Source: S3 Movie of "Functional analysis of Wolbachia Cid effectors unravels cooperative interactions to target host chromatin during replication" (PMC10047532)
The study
Wolbachia bacteria cause a conditional sterility in insects, cytoplasmic incompatibility, through two proteins. Earlier work proposed that CidB acts as a toxin and CidA as its antitoxin. The authors express fluorescent wild-type and mutant versions in cultured Drosophila melanogaster S2R+ cells, and also in transgenic flies, to learn which protein regions control location, binding and toxicity.

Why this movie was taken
It follows live S2R+ cells transfected to co-express both wild-type proteins (group IV wPip variants) from one construct with a self-cleaving peptide. Three panels show the same field: left, CidB (sfGFP fusion) in grey; middle, CidA (mKate2 fusion) in grey; right, merge with CidB in blue/cyan and CidA in magenta. No separate DNA or membrane marker is shown. The clock is hours:minutes, from 00:00 to 21:15; 86 frames, about 15 min apart. Scale bar 10 µm. Untransfected cells are not labelled.

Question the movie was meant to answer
Where are CidA and CidB in the cell over time when expressed together, and how do the cells behave over about a day?

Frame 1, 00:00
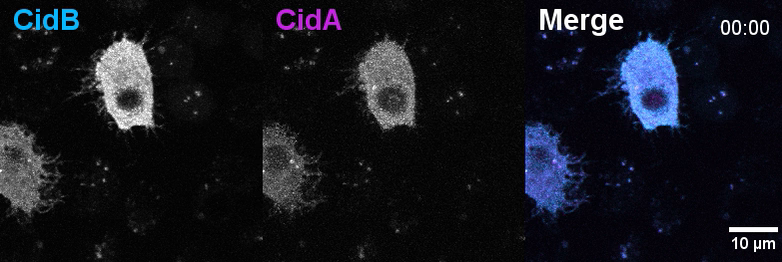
These are cultured fly cells made to produce a Wolbachia protein pair. CidB, the proposed toxin, carries a deubiquitylase domain, and CidA binds it. In insects, sperm from infected males fertilising uninfected eggs give embryos whose paternal chromosomes fail at the first division, and CidA is thought to rescue them. Here a single transcript encodes both proteins and the self-cleaving peptide separates them during translation, so each transfected cell should make both at similar rates. They can then pair in the cytoplasm or go their own ways. The movie asks where each protein goes, and whether a cell holding both survives and divides over a day.

Two cells are expressing, the upper one more strongly, probably because it took up more plasmid. Both look healthy and in interphase, spread with fine filopodia and, in the upper cell, a round, intact nucleus. CidB fills its cytoplasm and is largely excluded from the nucleus. CidA shares the cytoplasm but also gives a weak nuclear signal, so some CidA is probably there without CidB; unequal channel scaling prevents judging their ratio. Small puncta appearing in both channels, also among unlabelled neighbours, are probably autofluorescent lysosomes or granules rather than Cid aggregates.

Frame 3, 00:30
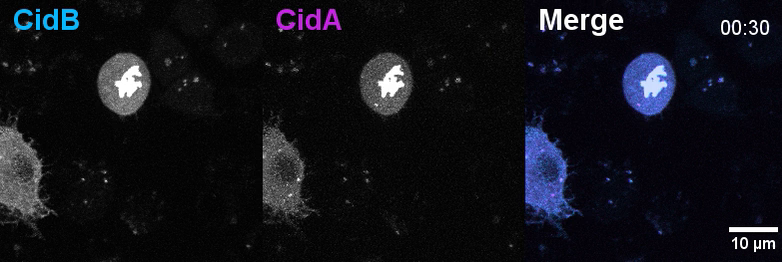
The upper cell has entered mitosis, and both Cid proteins have moved onto what are almost certainly its condensed chromosomes. It first retracted its filopodia and rounded up, as dividing cells do when they loosen adhesion and stiffen their cortex, while its nucleus still excluded CidB. Within the next 15 minutes that nuclear boundary disappeared, and CidB and CidA now coat the same compact mass with stubby, arm-like projections, probably prometaphase chromosomes. There is no DNA marker, but this shape and timing fit chromosomes better than a protein aggregate.

The cytoplasm dimmed as the mass brightened, so existing protein probably relocated rather than being newly made. The likely trigger is nuclear envelope permeabilisation, which lets cytoplasmic CidB reach chromatin; mitotic phosphorylation could also expose binding sites. The matching pattern suggests that the two bind as a complex, although saturated signal hides their ratio and cannot prove pairing. The lower cell, still in interphase, keeps both proteins mainly cytoplasmic, tying the switch to cell-cycle stage.

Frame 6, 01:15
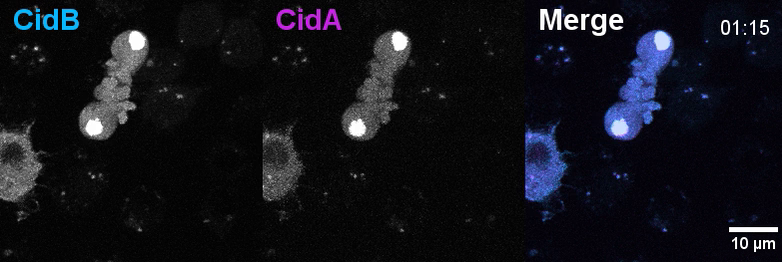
The upper cell has carried its Cid-coated chromosomes through metaphase and split them into two sets, so CidB on chromatin, with CidA alongside, has not blocked segregation here. The irregular mass gathered at the cell's equator by 00:45 and tightened into a straight plate by 01:00. Fifteen minutes later, two compact masses of similar size sat about 20 µm apart, along an axis roughly perpendicular to that plate. This confirms that the mass was chromosomes: an aggregate would not align and divide like this. No bridge or laggard is visible, although one lying outside the focal plane could be missed.

The spindle checkpoint was presumably satisfied, allowing the sister chromatids to separate. Cytokinesis is under way, with lobed blebs around the narrowed middle. These probably reflect actomyosin contraction and pressure where the cortex is weak, but mild stress is possible. Both proteins still coat the separated chromatin, so their release must come later than anaphase, if it comes at all. The lower cell remains in interphase.

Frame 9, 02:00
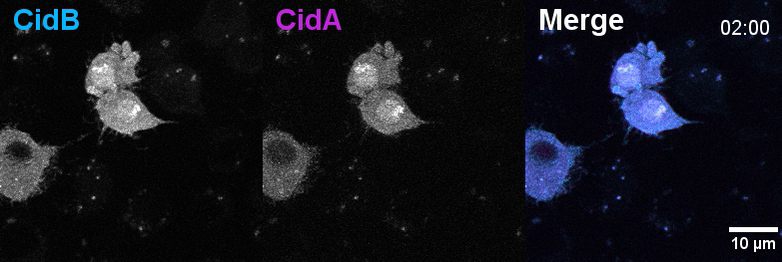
The two daughters are leaving mitosis and rebuilding interphase nuclei, and the Cid proteins are coming off the chromatin as they do so. By 01:30 each compact chromosome mass had loosened into a larger, dimmer, rounded nucleus, and the daughters had drawn together and begun to respread with filopodia. A clear boundary separates them, though a thin midbody bridge could persist. Some lobed blebs remain, mainly on the upper daughter, so its cortex is still unsettled.

CidB and CidA then faded within the nuclei over the next half hour, leaving a few bright patches in both channels. The reforming envelope probably trapped chromatin-bound CidB inside, and its binding then weakened as mitotic phosphorylation was reversed. Nuclear export is a likely route out, since the cytoplasm brightened somewhat; degradation could also contribute. The patches may be heterochromatin that releases the proteins late, but without a DNA marker that is a guess. The neighbouring interphase cell still excludes CidB from its nucleus.

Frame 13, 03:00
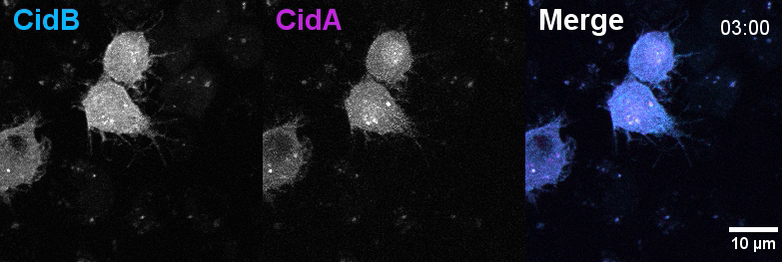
The daughters are settling into interphase, and the two Cid proteins have begun to part: CidB has evened out across each cell while CidA stays concentrated where the nucleus should be. From 02:30 to 03:00, CidB in that central zone roughly matches the surrounding cytoplasm, but CidA there is still about 1.4 times brighter. CidB may leave chromatin faster, or CidA may be held in the nucleus longer. Neither cell has restored the exclusion seen in the mother, whose nucleus held only about one seventh of the cytoplasmic CidB level, and the neighbour still shows a darker nucleus. Cytoplasm above or below these rounded cells adds to the central signal, but should affect both proteins alike.

The upper daughter's blebs were largely gone by 02:15, so they were probably a passing effect of mitotic exit rather than the start of death. It put out a long process, withdrew it by 02:45, and both cells now bear many filopodia, a sign of active actin and renewed adhesion.

The bright patches have broken into small, shifting puncta, relatively stronger for CidA. Most lie within the CidA-rich zone, which fits protein left on heterochromatin or in nuclear bodies. A round spot near the lower daughter's edge is more like a lysosome, where acid-tolerant red proteins such as mKate2 often outlast GFP.

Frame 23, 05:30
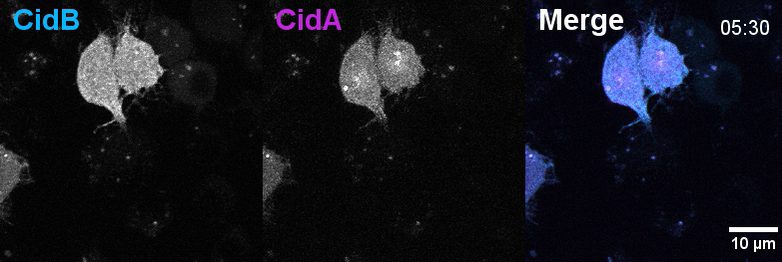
The daughters remain viable interphase cells some four hours after division, moving as a pair without either going back into mitosis. They swing from end-to-end to side by side while staying in contact. Long processes extend and retract within 15 to 30 minutes, as on the upper daughter at 03:45, so actin turnover and adhesion seem intact. Inheriting Cid proteins that had coated the chromosomes has caused no visible early damage.

The two proteins keep different balances inside the cell. In the central, probably nuclear, zone CidB stays close to the cytoplasmic level from 03:15 to 05:30, whereas CidA stays about 1.5 times higher. Neither daughter shows the dark nucleus that the neighbour still had at 03:45. CidB trapped when the envelope reformed is therefore leaving very slowly or remains bound, although overlying cytoplasm would also hide a dim nucleus.

CidA's puncta cluster within this CidA-rich zone, with little matching CidB. They could be CidA retained on chromatin or in nuclear bodies, since the diffuse CidA there is raised too; lysosomes gathered around the nucleus, where sfGFP is quenched or degraded sooner than mKate2, remain possible.

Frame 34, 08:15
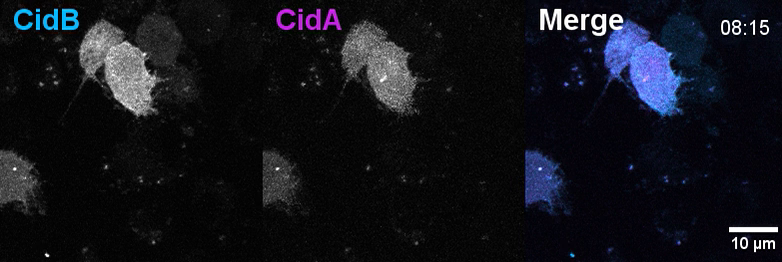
The daughters remain in interphase about seven hours after dividing, still motile and still touching, and the brighter one is now slowly losing CidB from its nucleus. In its central, CidA-rich zone CidB falls from about the cytoplasmic level at 05:45 to roughly 0.93 of it at 06:15-07:00 and 0.85 at 08:15. CidA there also falls, but stays above the cytoplasm. This steady decline fits slow export or slow release from chromatin, though spreading that thins the cytoplasm above the nucleus could contribute.

The pair reshuffle continually, one sliding largely over or under the other around 06:30-07:15 before both are distinct again at 07:45. One daughter now looks dimmer than its sister. CidB and CidA fall together there, so a thinner cell or one partly out of focus is likelier than selective loss of either protein.

CidA's central puncta in the brighter daughter settle from about 07:00 into one or two foci inside the CidB-poor zone. This argues against progressive CidA aggregation and fits either nuclear structures or a few perinuclear vesicles.

The lower cell rounded at about 07:00, then respread. Both proteins stayed diffuse, with no chromosome-like mass, so this was probably a brief loss of adhesion rather than mitosis. Neither daughter shows sustained blebbing or fragmentation, so there is still no sign of toxicity.

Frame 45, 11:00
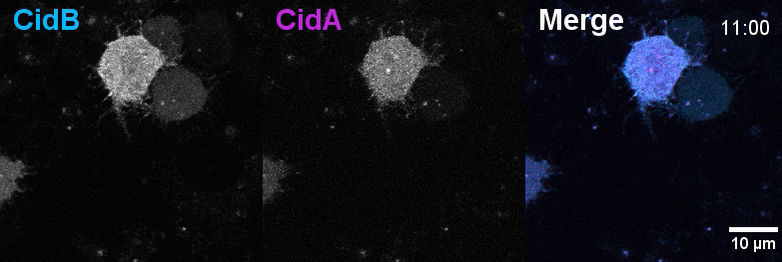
The brighter daughter's nucleus is becoming visibly poorer in CidB some nine hours after division. From 08:45 to 10:30 a central, probably nuclear, zone holds about 0.8 of the cytoplasmic CidB level but as much or slightly more CidA, so it stands out as relatively CidA-rich. The drop continues the slow decline of the preceding hours rather than starting here. CidB exclusion is therefore recovering, but it is far from the mother's, whose nucleus held about one seventh of the cytoplasmic level. The contrast is weaker again at 11:00, perhaps because cytoplasm lies above the nucleus. One or two CidA foci stay within this zone, so they could be nuclear CidA or vesicles lying over the nucleus.

The dimmer daughter moves in and out of the imaged plane behind its sister. It trails a long process at 08:45-09:15, stands out as a rounded body at 09:45, is hidden at 10:00, and shows dimly again at 10:15 before largely disappearing. It appeared intact when last seen, so movement in depth or out of the field is likelier than death. The brighter one keeps remodelling its filopodia and has not re-entered mitosis.

Two adjacent cells give weak CidB-channel signal with barely any CidA, perhaps from low expression below CidA detection, or autofluorescence.

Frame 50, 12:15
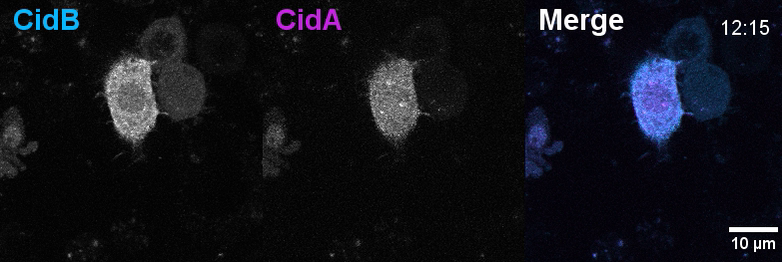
The tracked daughter is firmly in interphase: from 11:15 its central, probably nuclear, zone holds about three quarters of the cytoplasmic CidB level but retains CidA, and the contrast is clear again at 12:15. The weaker contrast at 11:00 was therefore probably a matter of focus or overlying cytoplasm. Two CidA foci often lie on opposite sides of this zone and shift between frames as the cell changes shape, so nuclear bodies and perinuclear vesicles both remain possible. The cell extends and withdraws broad processes along its weakly labelled neighbours, then elongates, still adherent and without blebs. The upper neighbour now shows a dark, nucleus-like centre, consistent with low CidB expression, though cytoplasmic autofluorescence would look similar.

An expressing cell at the field edge lost its filopodia and had a smooth, rounded margin by 11:30-11:45. At 12:00-12:15 it bears lobes around a rounded patch rich in both proteins. This closely resembles the mother's mitotic exit, with Cid proteins still on a reforming nucleus, so it has probably just divided. The cell is cut off and no chromosome separation is seen, so early death is also possible.

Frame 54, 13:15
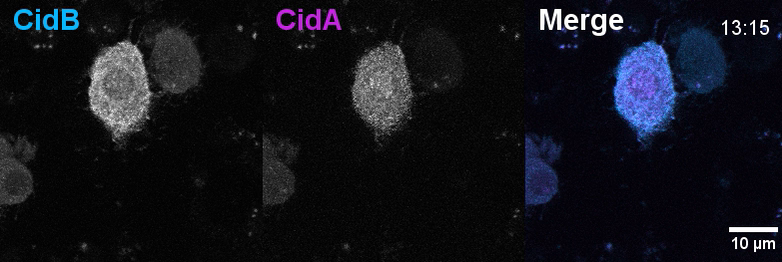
The tracked daughter holds a stable interphase distribution, about eleven hours after its chromosomes separated. Its probable nucleus is clearest at 12:45-13:00, as a round zone with about three quarters of the cytoplasmic CidB level but CidA at or slightly above it. An intact envelope alone does not explain this, because in the study's movie of CidB expressed without CidA the protein concentrates strongly in interphase nuclei. CidA probably holds CidB in the cytoplasm as a complex; in fly extracts CidA binding also abolishes CidB's contact with the nuclear import receptor karyopherin-α (PMC6881146). The CidA in the nucleus is then probably a pool without an equal share of CidB. Filopodia and short processes form and retract within one or two frames, so the cell remains motile and visibly healthy.

CidA foci lie within the nuclear zone, especially at 13:00, with little matching CidB. The adjacent cell's puncta appear in both channels, so they are probably autofluorescent and a poor guide to these.

The edge cell lost its bright patch by 12:30. From 13:00 to 13:15 a smooth, rounded body beside a lobed region shows a CidB-poor, relatively CidA-rich nucleus. That makes early death less likely and, if the cell had just divided, means partial CidB exclusion can return within about an hour.

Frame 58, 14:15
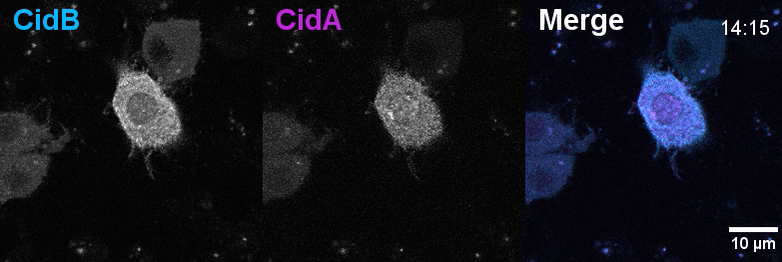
The surviving daughter remains in interphase about thirteen hours after its chromosomes separated, with its nucleus now sharply outlined. The nuclear zone blurs at 13:30-13:45 as the cell changes shape, then returns by 14:00. At 14:15 it is a round compartment with less CidB than the cytoplasm but CidA retained, bounded by a thin dark rim that is probably the nuclear envelope and its membranes, which would exclude both soluble proteins. The blurring therefore probably reflects focus or overlying cytoplasm rather than protein shuttling. CidA foci still sit at or near this edge, so a vesicular or nuclear origin stays unresolved. A long thin process present at 13:45 is gone by 14:00, so adhesion remains dynamic.

At the field edge, two similarly labelled bodies now lie side by side, separated by a narrow cleft, and by 14:15 one extends a ruffled protrusion. They are probably sister cells, which strengthens the mitotic-exit reading and makes early death unlikely, although a neighbour crawling into view could look the same.

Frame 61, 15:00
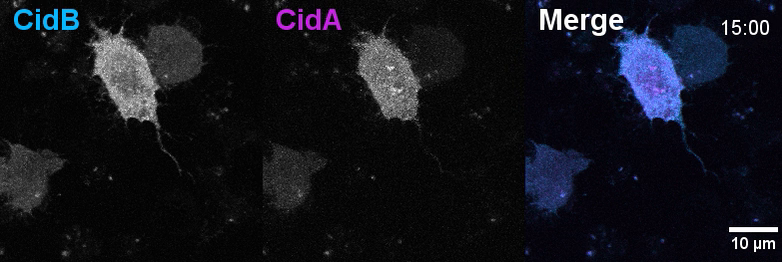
The surviving daughter has gone from compact to crawling, still in interphase about fourteen hours after its chromosomes separated. It loses most of its filopodia at 14:30, then elongates and shifts away from its former lower edge. By 15:00 it trails a long thin process, with its rear margin scalloped between anchored points. The process was already faintly visible at 14:45 with its tip in much the same place, so it is probably a retraction fibre left as the body pulled away rather than new outgrowth. Such traction suggests adhesion and contractility remain intact.

The nuclear zone stays CidB-poor and CidA-rich through 14:45 but is shallower at 15:00, probably again from focus or overlying cytoplasm. CidA foci keep shifting around it.

The weakly labelled neighbour rounds up and loses its dark nuclear outline, yet no chromosome-like mass appears, so mitosis is not supported. At the field edge, the paired cells separate and only one remains in view, spread and ruffled, consistent with viable, independently moving cells.

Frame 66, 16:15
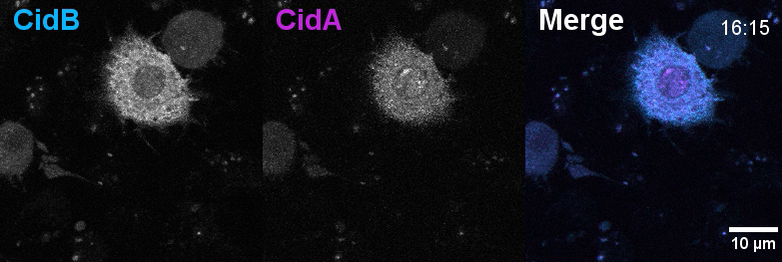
The surviving daughter rounds briefly, then spreads again, and now shows its clearest interphase distribution, about fifteen hours after its chromosomes separated. Its trailing process is gone by 15:15, and by 16:15 the body is broad with short filopodia. CidB stays lower in the round nucleus than in the cytoplasm from 15:15, so the shallow contrast at 15:00 was probably optical. CidA remains in the nucleus, supporting some CidA there without an equal share of CidB.

CidA foci still gather at or just inside the nuclear edge, so vesicles and nuclear structures remain possible. The cytoplasm has become mottled, probably because organelles exclude both proteins. A round dark hole at 16:00, perhaps a vacuole, is no longer evident at 16:15.

The edge cell shows a CidB-poor nucleus at 15:30, supporting interphase. Lobed material beside it then thins into a fan with a fine tail; this is probably a protrusion, though a detached cytoplasmic fragment is possible.

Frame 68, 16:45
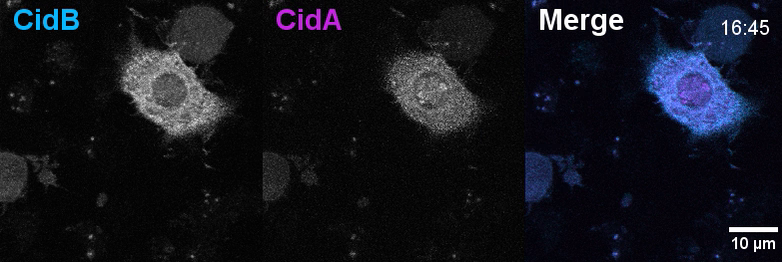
The surviving daughter remains in interphase with an intact nucleus, about fifteen and a half hours after its chromosomes separated, and is spreading again. Its nucleus stays CidB-poor and CidA-containing in all three frames even as the body narrows at 16:30 and then elongates, with a thin, fading edge at one end by 16:45 that is probably a new lamella. The partitioning is therefore stable while the cell changes shape.

CidA foci move from an arc near the nuclear edge to a central cluster at 16:30, then to opposite sides by 16:45, with little matching CidB. They stay within the nuclear outline, so nuclear CidA gains some support, but vesicles above or below the nucleus could rearrange this way too. Darker cytoplasmic patches probably mark organelles that exclude both proteins.

The edge cell's body fills the fan's former place at 16:30, tapering into a fine process, then withdraws and leaves a lobed piece beside it, apparently joined by thin strands. This favours a dynamic protrusion over a detached fragment.

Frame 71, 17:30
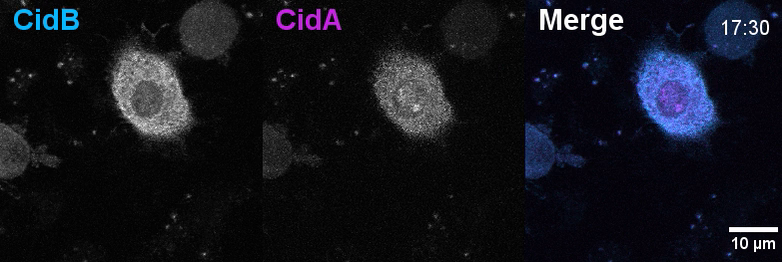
The surviving daughter stays in interphase about sixteen hours after its chromosomes separated, spreading and contracting around an intact nucleus. It widens with a thin, ragged lamella at 17:00, shifts sideways by 17:15 with a smooth concave edge, probably cortex under tension between two adhesions, and moves back as a compact oval by 17:30. It shows no blebs, and CidB stays lower in the nucleus than in the cytoplasm throughout, so this remodelling does not breach the barrier.

One CidA focus holds much the same place inside the nuclear edge from 17:00 to 17:30 while the cell moves, with little matching CidB. This favours a nuclear structure more than the earlier shuffling did, though a vesicle tethered to the envelope would also travel with it.

The weakly labelled neighbour remains rounded and featureless, without a chromosome-like mass. The edge cell's lobed piece joins its body broadly at 17:15, further supporting a protrusion, although its lobes could be blebs.

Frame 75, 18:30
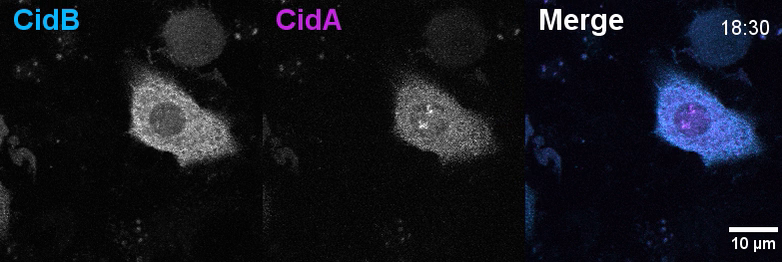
The surviving daughter remains in interphase about seventeen hours after its chromosomes separated, and its CidA foci now look more like nuclear structures than passing vesicles. Two lumpy clusters lie on roughly opposite sides of the nucleus from 17:45 to 18:30, inside the CidB-poor zone and without matching CidB. Their shared axis tilts at 18:00 and swings back by 18:15, as it might if the nucleus rotated while cytoskeletal forces pulled on it. CidA could be concentrated on chromatin or in nuclear bodies, separately from CidB, but vesicles pressed above or below the nucleus cannot be excluded without a nuclear marker.

The cell elongates, draws out a tapering process at 18:00, compacts by 18:15, then spreads a broad lobe. CidB stays lower in the nucleus throughout, so the barrier withstands this pulling.

The edge cell has mostly left view, leaving a curled, lobed piece with no visible connection. That revives the detached-fragment possibility, although the link may lie outside the field.

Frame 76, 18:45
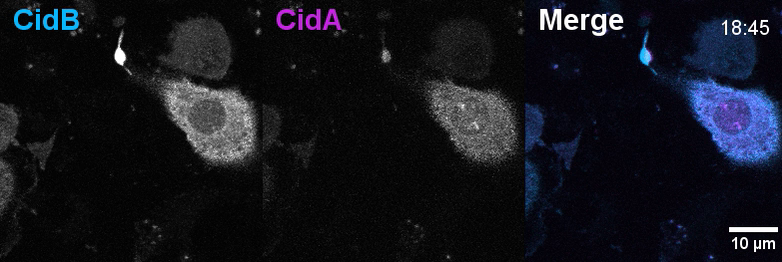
The tracked daughter crawls about 8 µm in 15 minutes, still in interphase, carrying an intact, CidB-poor nucleus and leaving a thin, fading tail on the side it came from. The two CidA clusters travel with the nucleus and stay inside its outline, although they are smaller and their shared axis has swung. This adds support for nuclear CidA structures in a rotating nucleus, but vesicles tethered to the envelope could also be carried along.

A small, spindle-shaped body with a fine process at each end has appeared near that tail, with intense CidB-channel signal and comparatively weak CidA. It could be a varicosity on another cell's process, but small bodies equally bright in the CidB channel also crossed the field away from any cell at 13:45 and 14:00, so a drifting cell fragment or debris is at least as likely. A CidA-rich rim on one side may be movement between channel exposures, so it is poor evidence that the proteins separate.

The weakly labelled neighbour has lost its round outline and seems to be respreading. At the field edge, cell bodies reappear beside the lobed piece, now fan-shaped with fine tails, which again favours a protrusion.

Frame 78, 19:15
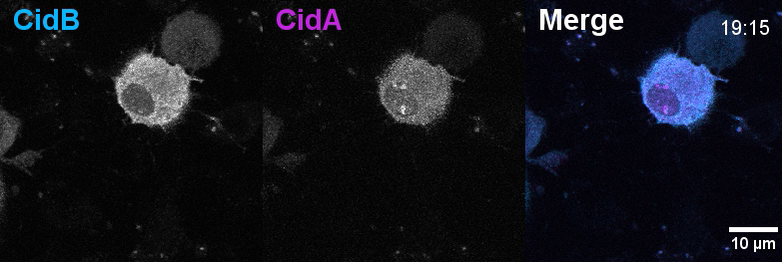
The tracked daughter has reversed direction and rounded up, but it is still in interphase. It moves back toward its thin tail, so that tail was probably still anchored or served as the new front. By 19:15 it is compact and nearly circular, with short filopodia and fine strands on the side it left, probably retraction fibres. Rounding preceded the mother's mitosis too, but this cell has rounded before without dividing. Its nucleus still holds clearly less CidB, at about 0.6 of the cytoplasmic level, so mitotic entry is not established.

The nucleus ends up off-centre against the side toward which the cell moved, probably pushed by cytoskeletal forces or cytoplasmic flow. The two CidA clusters travel with it over some 14 µm and keep a similar spacing and orientation, which strengthens a nuclear or envelope-bound location. One cluster now touches the nuclear edge, so tethered vesicles remain possible.

The CidB-bright spindle body shifts slightly, shows a longer process at 19:00 and is gone by 19:15. A passing fragment or a process crossing the imaged plane would both look like this, so it says little about the Cid proteins.

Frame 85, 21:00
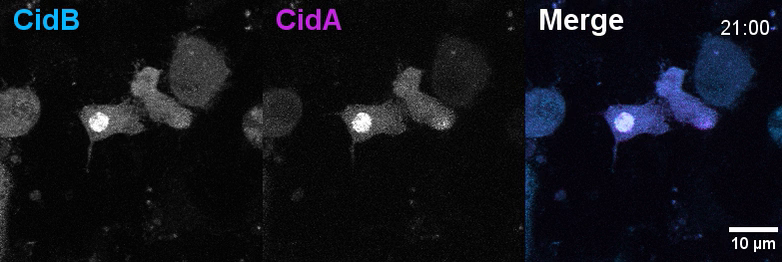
The tracked daughter has entered its own mitosis, about nineteen hours after the first division, so cells carrying both Cid proteins can cycle again. At 19:45 its nucleus still held only about half the cytoplasmic CidB level, with its two CidA foci; by 20:00 the cell had rounded and both proteins coated the chromosomes. Its cytoplasm dimmed and lost CidB more than CidA, supporting relocation of the cytoplasmic CidB pool once the envelope opens. The CidA foci are no longer distinct, consistent with nuclear structures merging into the saturated chromatin.

The chromosomes were still an irregular band at 20:30, then one compact set lay against the edge of a blebbing cell at 20:45. That set covers about half the band's area, as one of two separated sets should. Envelope opening to separation took about 45 minutes, much as in the mother, so no mitotic delay is evident. By 21:00 two bodies are respreading, but only one shows a rounded, Cid-coated nucleus. The other set is probably out of focus, perhaps beneath the second body's CidA-rich end, but equal segregation is unconfirmed.

The separate CidB-bright object at 20:45, some 10 µm away, is unlikely to be the sister set: its CidA signal is weak and displaced, whereas the coated chromosomes saturate in both channels. It is probably a drifting fragment.

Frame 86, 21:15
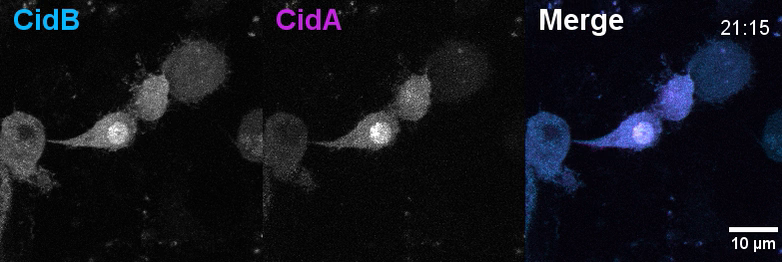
The daughter with the visible nucleus is leaving its second mitosis, and the Cid proteins are starting to come off its chromatin, as they did after the first. Its nucleus has dimmed and become mottled while the cytoplasm brightened, which fits release and export as mitotic binding weakens, though a focus shift could contribute. The nucleus is now CidA-rich relative to the cytoplasm. The same imbalance appeared in both daughter nuclei after the first division, so CidB may leave first, in keeping with CidA's interphase presence in the nucleus.

This cell has drawn into a teardrop with a long, thin process reaching toward a neighbouring expressing cell, so its adhesion and cytoskeleton are active. Its presumed sister has compacted. It shows no bright Cid-coated nucleus, but a patch off its centre is relatively CidA-rich, where the 21:00 end patch may have moved. This could be its nucleus above or below the imaged plane, which slightly supports two-way segregation without proving it.

Over the day, co-expressing cells survived and re-entered mitosis, with both proteins cycling between cytoplasm and chromatin. In the study's separate movie of CidB without CidA, CidB stayed nuclear and both cells followed blebbed or broke up within about seven hours. That contrast suggests CidA protects, although this movie alone cannot show it.

